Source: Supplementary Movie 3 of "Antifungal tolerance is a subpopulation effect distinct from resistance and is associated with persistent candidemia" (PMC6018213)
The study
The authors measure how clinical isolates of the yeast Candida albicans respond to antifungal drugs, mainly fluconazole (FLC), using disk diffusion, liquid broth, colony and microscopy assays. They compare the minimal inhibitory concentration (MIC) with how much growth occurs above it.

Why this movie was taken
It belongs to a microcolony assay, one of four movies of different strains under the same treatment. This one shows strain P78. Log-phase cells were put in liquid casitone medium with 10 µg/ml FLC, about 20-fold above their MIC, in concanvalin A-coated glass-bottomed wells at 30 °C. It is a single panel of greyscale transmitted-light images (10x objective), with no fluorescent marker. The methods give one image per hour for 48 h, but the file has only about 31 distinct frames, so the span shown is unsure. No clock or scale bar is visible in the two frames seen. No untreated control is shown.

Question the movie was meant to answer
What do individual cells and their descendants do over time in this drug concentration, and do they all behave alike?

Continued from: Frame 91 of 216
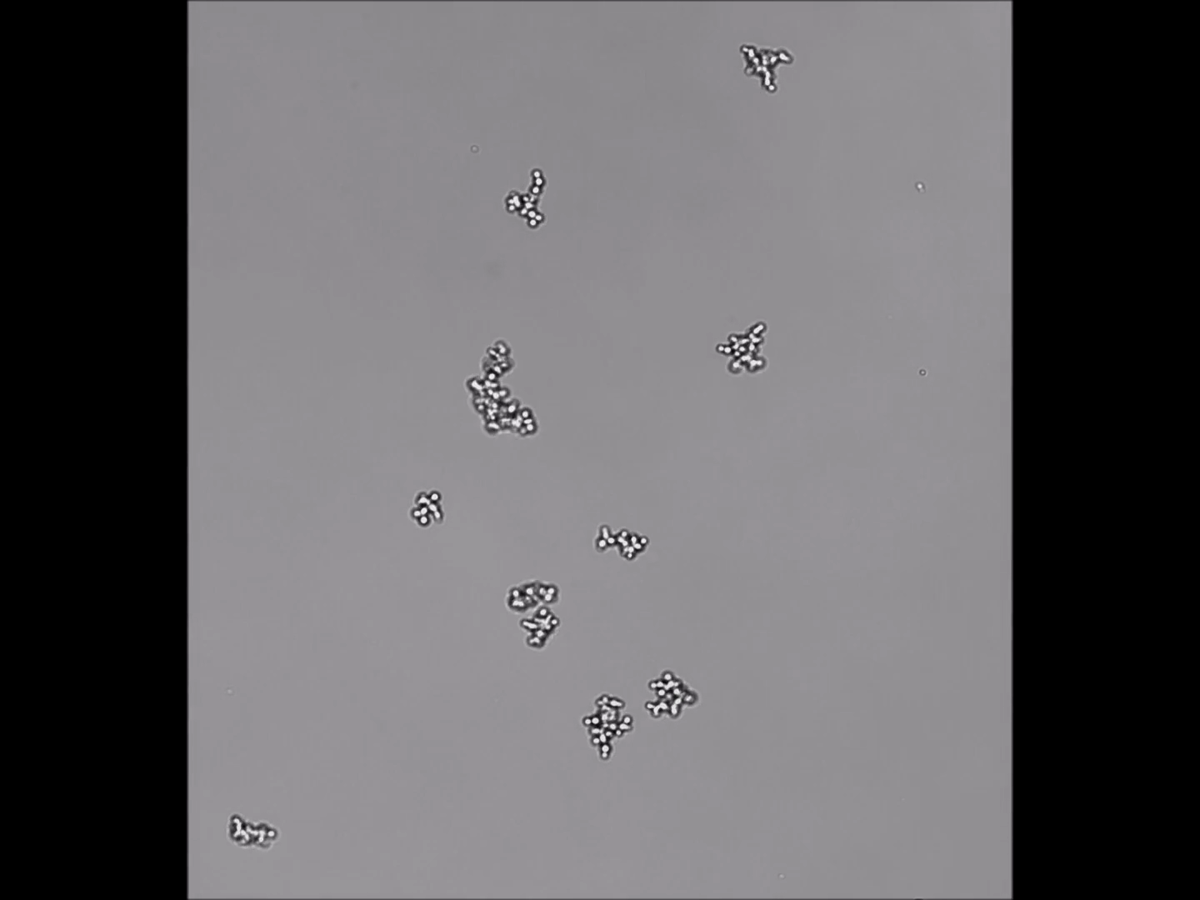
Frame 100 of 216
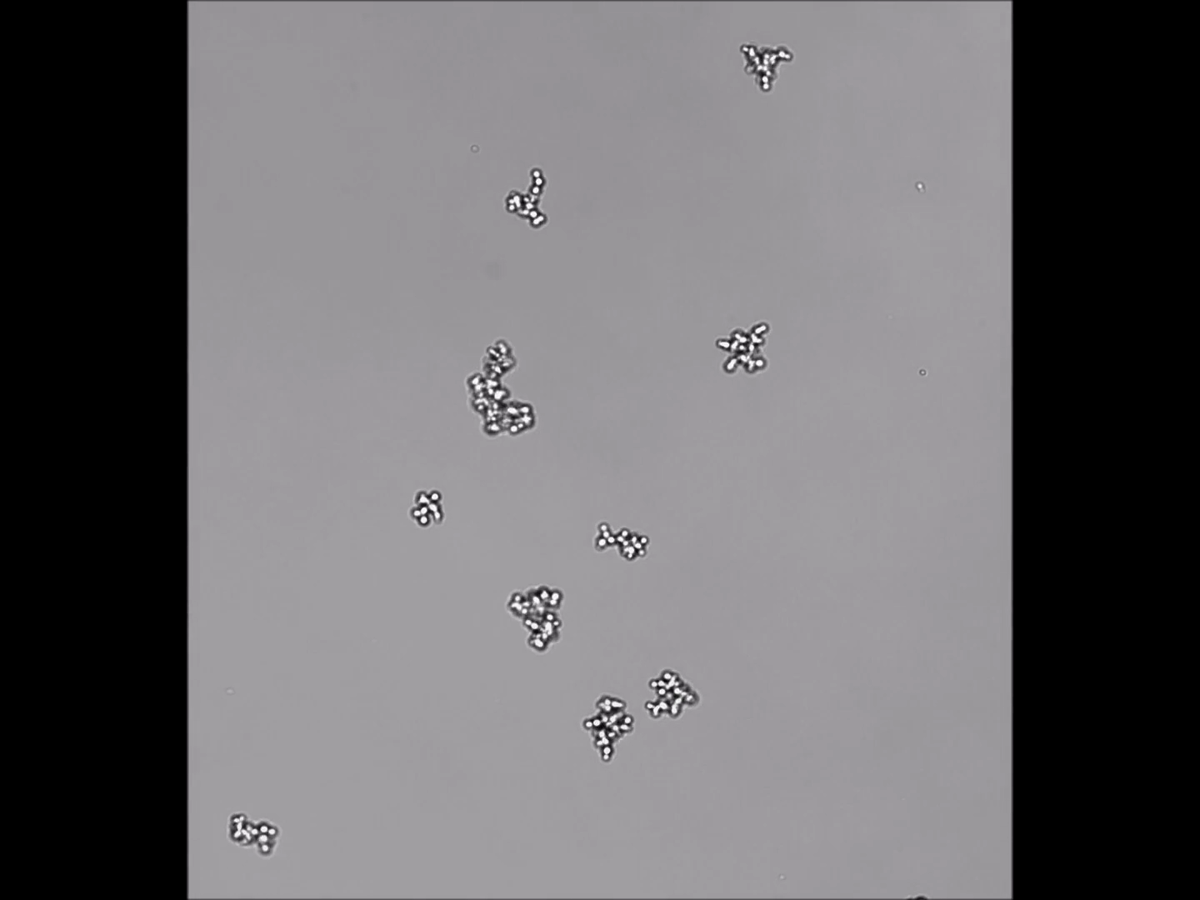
Cells rearrange more than they multiply over this one imaging step, while the total ground they cover rises by about 6 to 7%, consistent with fluconazole still limiting membrane growth. The family that had opened into two groups closes its gap into one mass, so that opening was not a lasting separation. Its halves may have stayed joined, or have been pushed back into contact by budding. The curved cluster tucks its far arm inward, and the topmost family swings its lower arm; neither shows a clear gain.

The isolated family at the lower left goes from a compact row to two lobes and spreads by about a third. One or two of its extra bodies could be new buds, but most of the change looks like stacked cells unfolding onto the glass. The small family below the curved cluster again holds about eight or nine bodies in the same arrangement and enlarges only slightly, as the topmost and lower clusters do, so it is not set apart as arrested. No cell visibly lyses, so this looks like inhibited growth rather than overt killing.

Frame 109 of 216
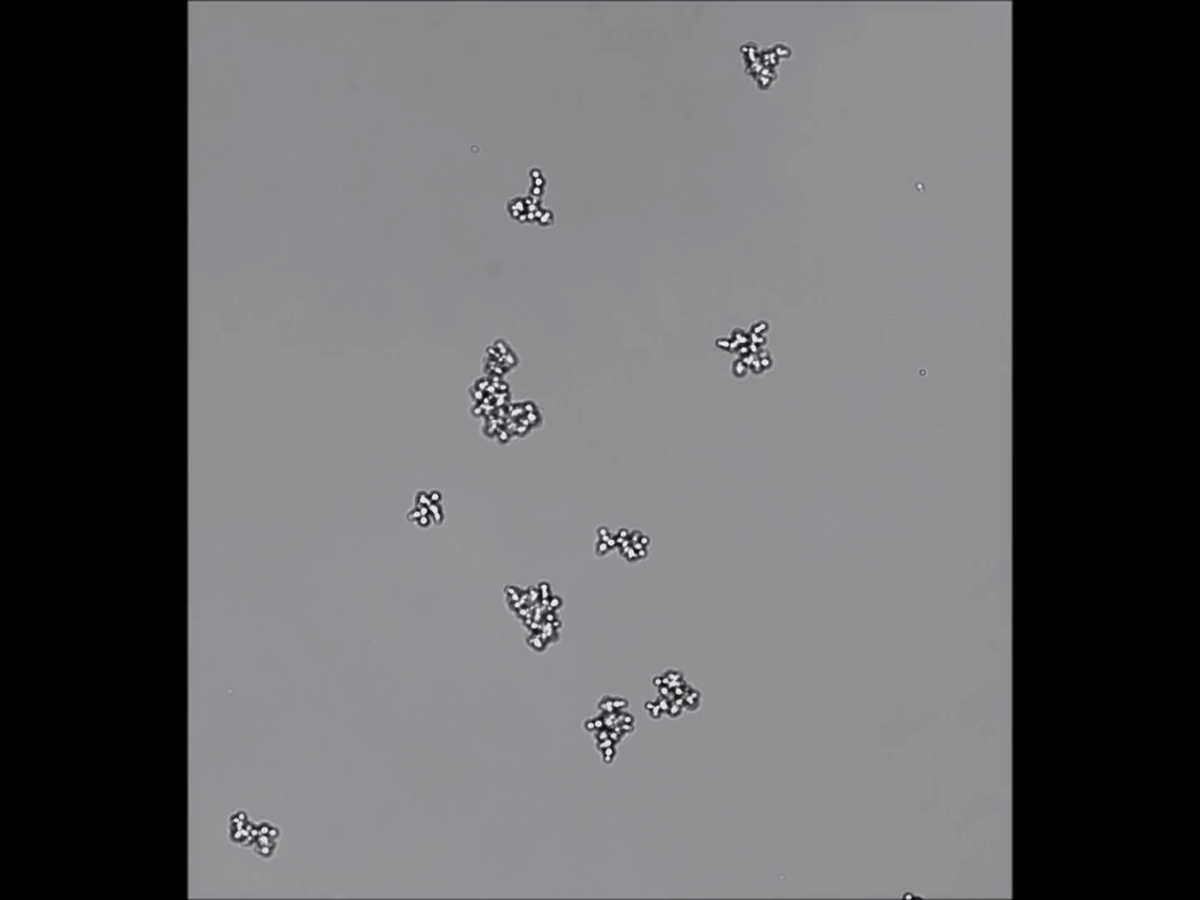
Even the small, slow family below the curved cluster is budding, so fluconazole is restraining *C. albicans* division here without fully stopping it. That family pushes out a narrow new projection on its outer side while its other cells stay in place. It is most likely a bud, though a displaced hidden cell is possible until it enlarges.

The curved cluster fills out and covers about 15% more ground, some of it perhaps cells spreading onto the glass. The crowded family below it extends a corner outward, and the X-shaped family and the chain below the topmost family fold their lower arms with little clear gain. Attached cells are probably being pivoted by neighbouring buds. A few cells of a further group, mostly outside the field, now show at its lower edge, so they came into view by growth or by being pushed. Uneven, slow division fits limited ergosterol supply that varies between cells, but that is inference. No lysis is visible.

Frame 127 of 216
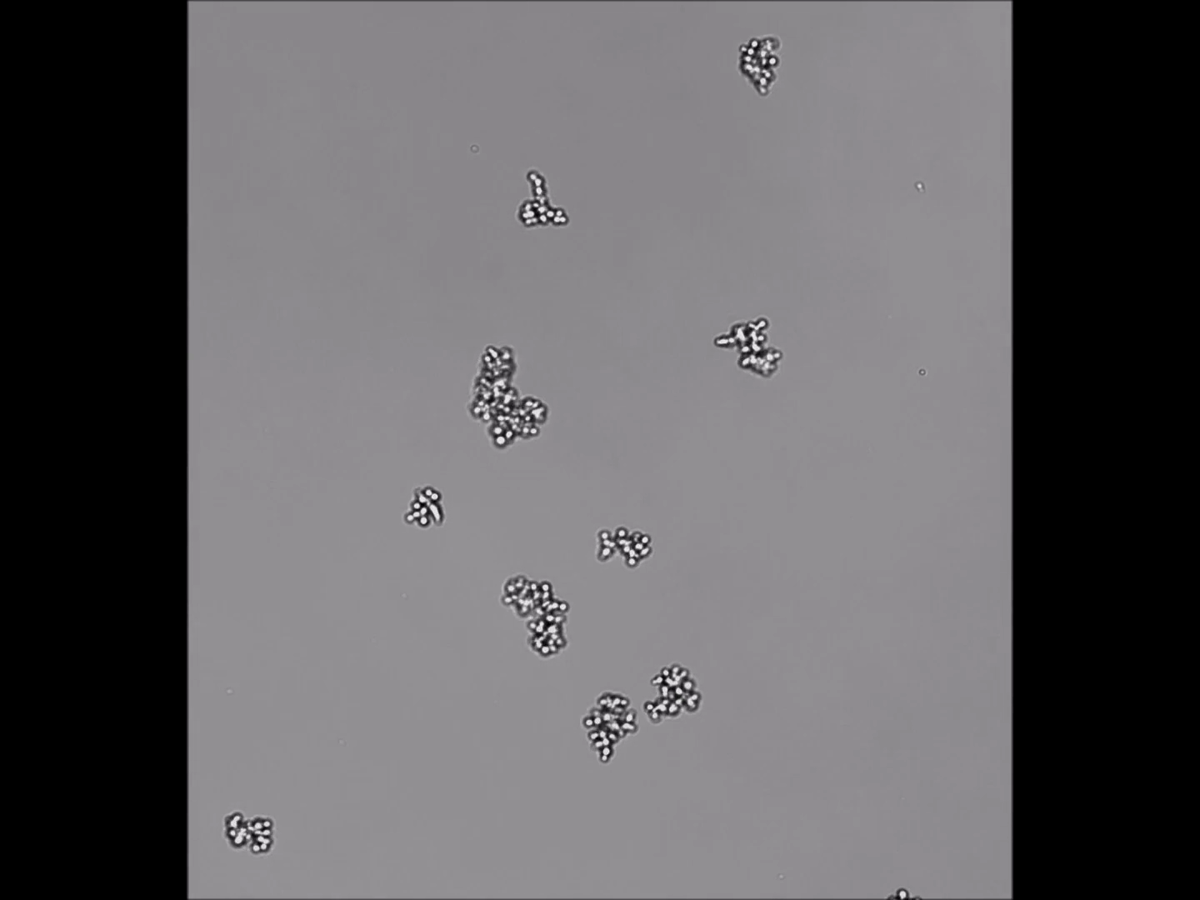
Fluconazole still has not stopped budding in this strain, and families add cells slowly over what look like two imaging steps. The small family below the curved cluster gives the clearest case: its narrow projection is now a rounded cell, so it was most likely a bud, and the family reaches about ten bodies. That favours slow cycling over arrest. A long, curved body on its opposite side could be an elongated cell or a mother and bud in line, so it is not evidence of a filament.

The crowded family first shows elongated bodies along its margin, probably mother-bud pairs, then rearranges into two lobes of rounder cells joined at a waist. Its cells have been pushed apart before and rejoined, so this need not be separation. The curved cluster fills the neck against the compact family, while the topmost family folds its arms together, perhaps with a few new cells. Residual or unevenly depleted ergosterol could sustain this growth, as could tolerance. No cell visibly lyses.

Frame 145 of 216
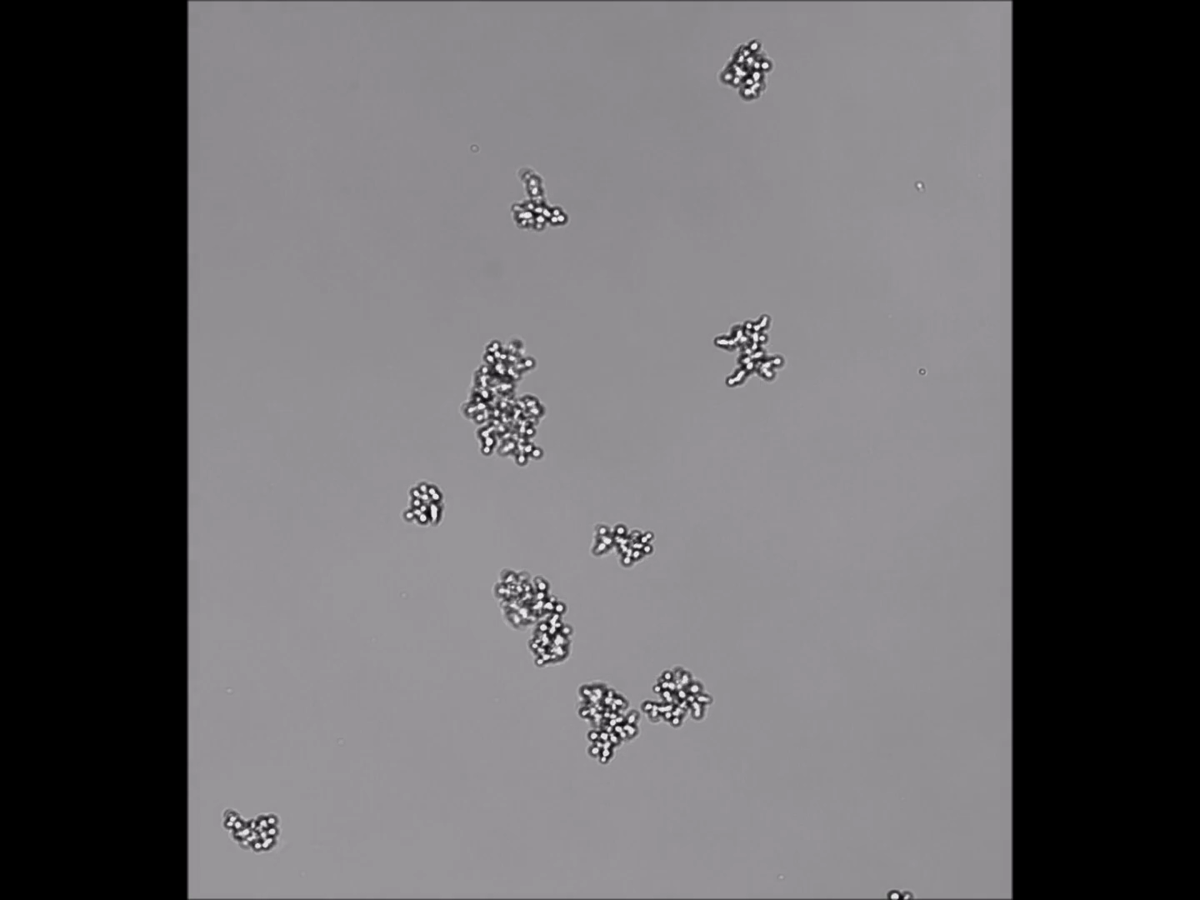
Budding continues across two imaging steps, so fluconazole is still slowing rather than stopping *C. albicans* division. The merged curved and compact cluster grows most visibly: its lower end pushes out two short arms, cells then fill much of the gap between them, and new bodies project from its upper end. The pair of neighbouring families near the bottom also fills out along its margins; much of the lower-left one's spread comes as a heaped part opens into a second lobe.

Elsewhere, attached cells mostly shift. The family at the right unfolds its lower lobe into a thin outward arm, probably stacked cells spreading plus a few buds. The crowded family closes its waist and then reopens it, so that narrowing is not separation, and part of its upper lobe lifts off the glass out of focus.

The slow family below the merged cluster and the open family beside it each cover only about a tenth more ground, half the gain of the field as a whole. The slow family's long curved body becomes straighter and does not extend, which argues against a growing filament. These uneven gains fit variable sterol limitation or tolerance, but crowding prevents reliable rates. No cell visibly lyses.

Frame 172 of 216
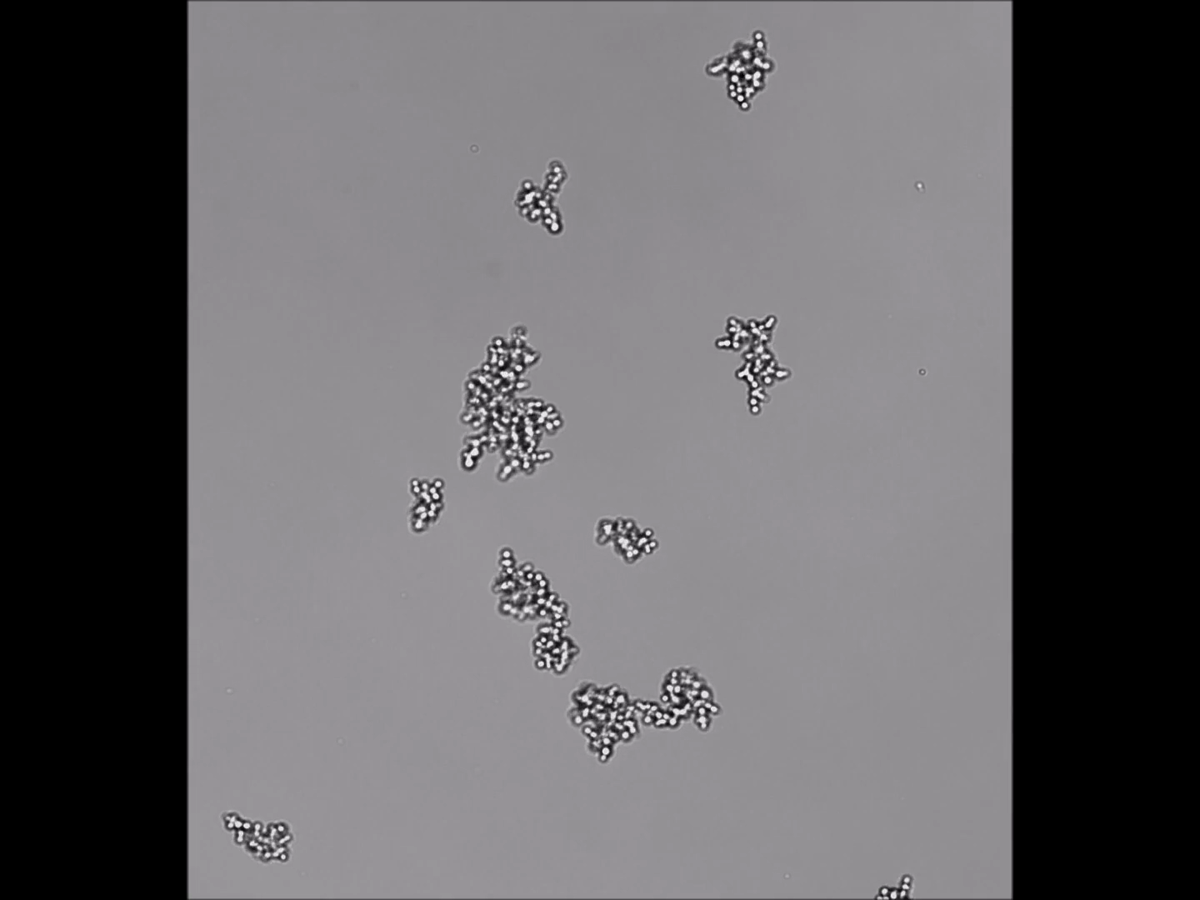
Most families keep budding across three imaging steps, together covering about 30% more ground, so this strain is still making enough membrane to divide despite fluconazole. The merged cluster pushes short arms out from its lower and outer edges, the topmost family sends out several projections, and the crowded family raises a short chain at its far end. These chains are mostly beads of rounded cells, so they look like attached buds rather than hyphae.

The neighbouring families near the bottom grow into contact through a bridge of cells, so they can no longer be counted separately. The family at the right swings its lower arm and also adds several cells along it, widening by about a third.

The slow family gains a few bodies at most and tilts as it rearranges. Its long body stays in place without lengthening for two steps, then is lost to view when the family turns, so its identity is still open. The open family closes its gap with the smallest net gain, under a tenth. Variable tolerance or sterol depletion could explain this unevenness, but larger families also have more cells able to bud. No cell visibly lyses.

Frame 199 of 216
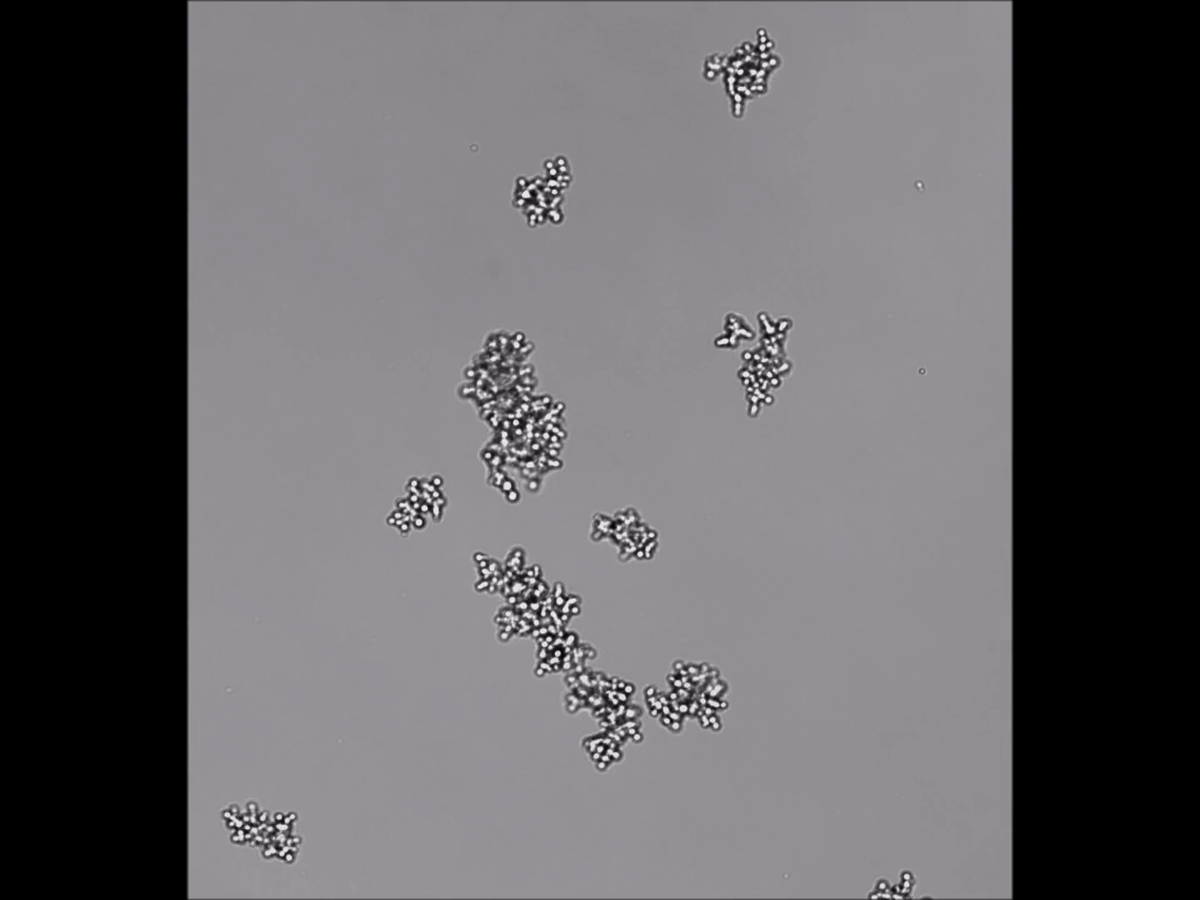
Every family still holds budding lineages, and after this many divisions the ergosterol made before exposure is becoming a weaker explanation for the growth. Families that began with two to seven bodies now mostly hold dozens, so that pool should be diluted about tenfold. The cells probably retain some Erg11 activity or tolerate abnormal sterols, though neither is measured here. The ground covered rises by a steady 7 to 9% per step, with no sign of the growth running down.

The slow family spreads a new lobe at the first step, going from about a dozen visible bodies to more than twenty. Its cells do not behave alike: the lobe is full of small budding cells, while an enlarged round cell beside it shows no clear bud and the long body, visible again, has not extended. A pale body at the lobe's tip could be an empty cell or one out of focus. The open family widens by about a quarter, in line with its neighbours.

The crowded family broadens, sprouts short side arms and meets its lower neighbour. At the last step the bridge between the two bottom families breaks, its cells staying mostly with the right-hand group, and the family at the right sheds a small clump. Budding pressure on weak attachments probably causes both. No clear lysis or filament is visible.

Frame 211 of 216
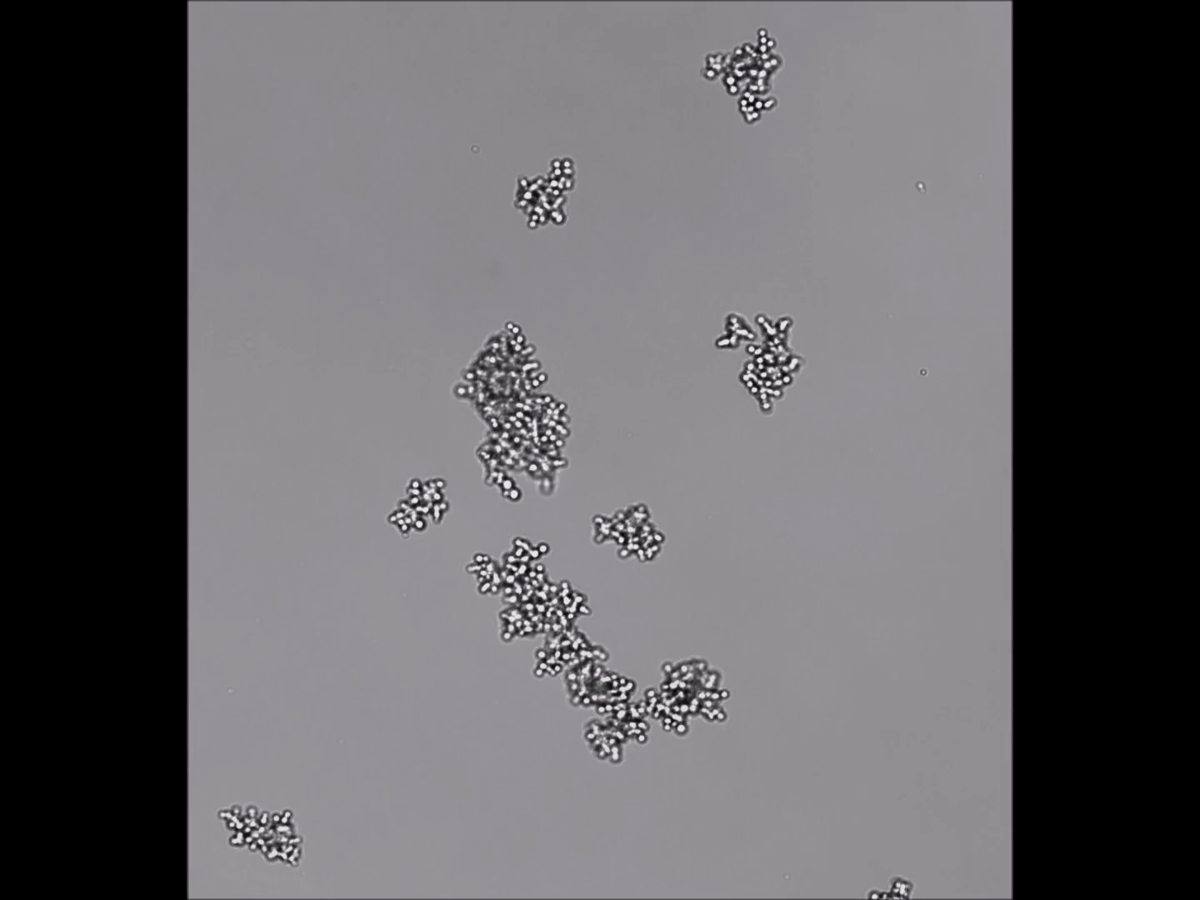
Budding continues in most families through one more imaging step, with about 9% more ground covered, so fluconazole has still not produced a shared arrest. The merged cluster extends at its upper end and fills in below. Its interior looks denser and less sharply focused, probably because new cells are stacking above the glass, where counts miss them. The topmost family's thin lower arm becomes a small clump of rounded cells, through budding, folding or both.

The bridge between the two bottom families closes again, so its break was not a lasting separation. The clump shed by the right-hand family keeps its three-armed shape with no clear new bud, while its parent folds its lower arm inward and the gap narrows.

Of the two small families below the merged cluster, the open one spreads by about a fifth, with new bodies at its edges, and the other barely changes, as does the chain below the topmost family. In the latter family the enlarged round cell still has no visible bud. This unevenness fits slow growth above the MIC with variable tolerance or timing, not two clear classes of family. No clear lysis or filament is visible.

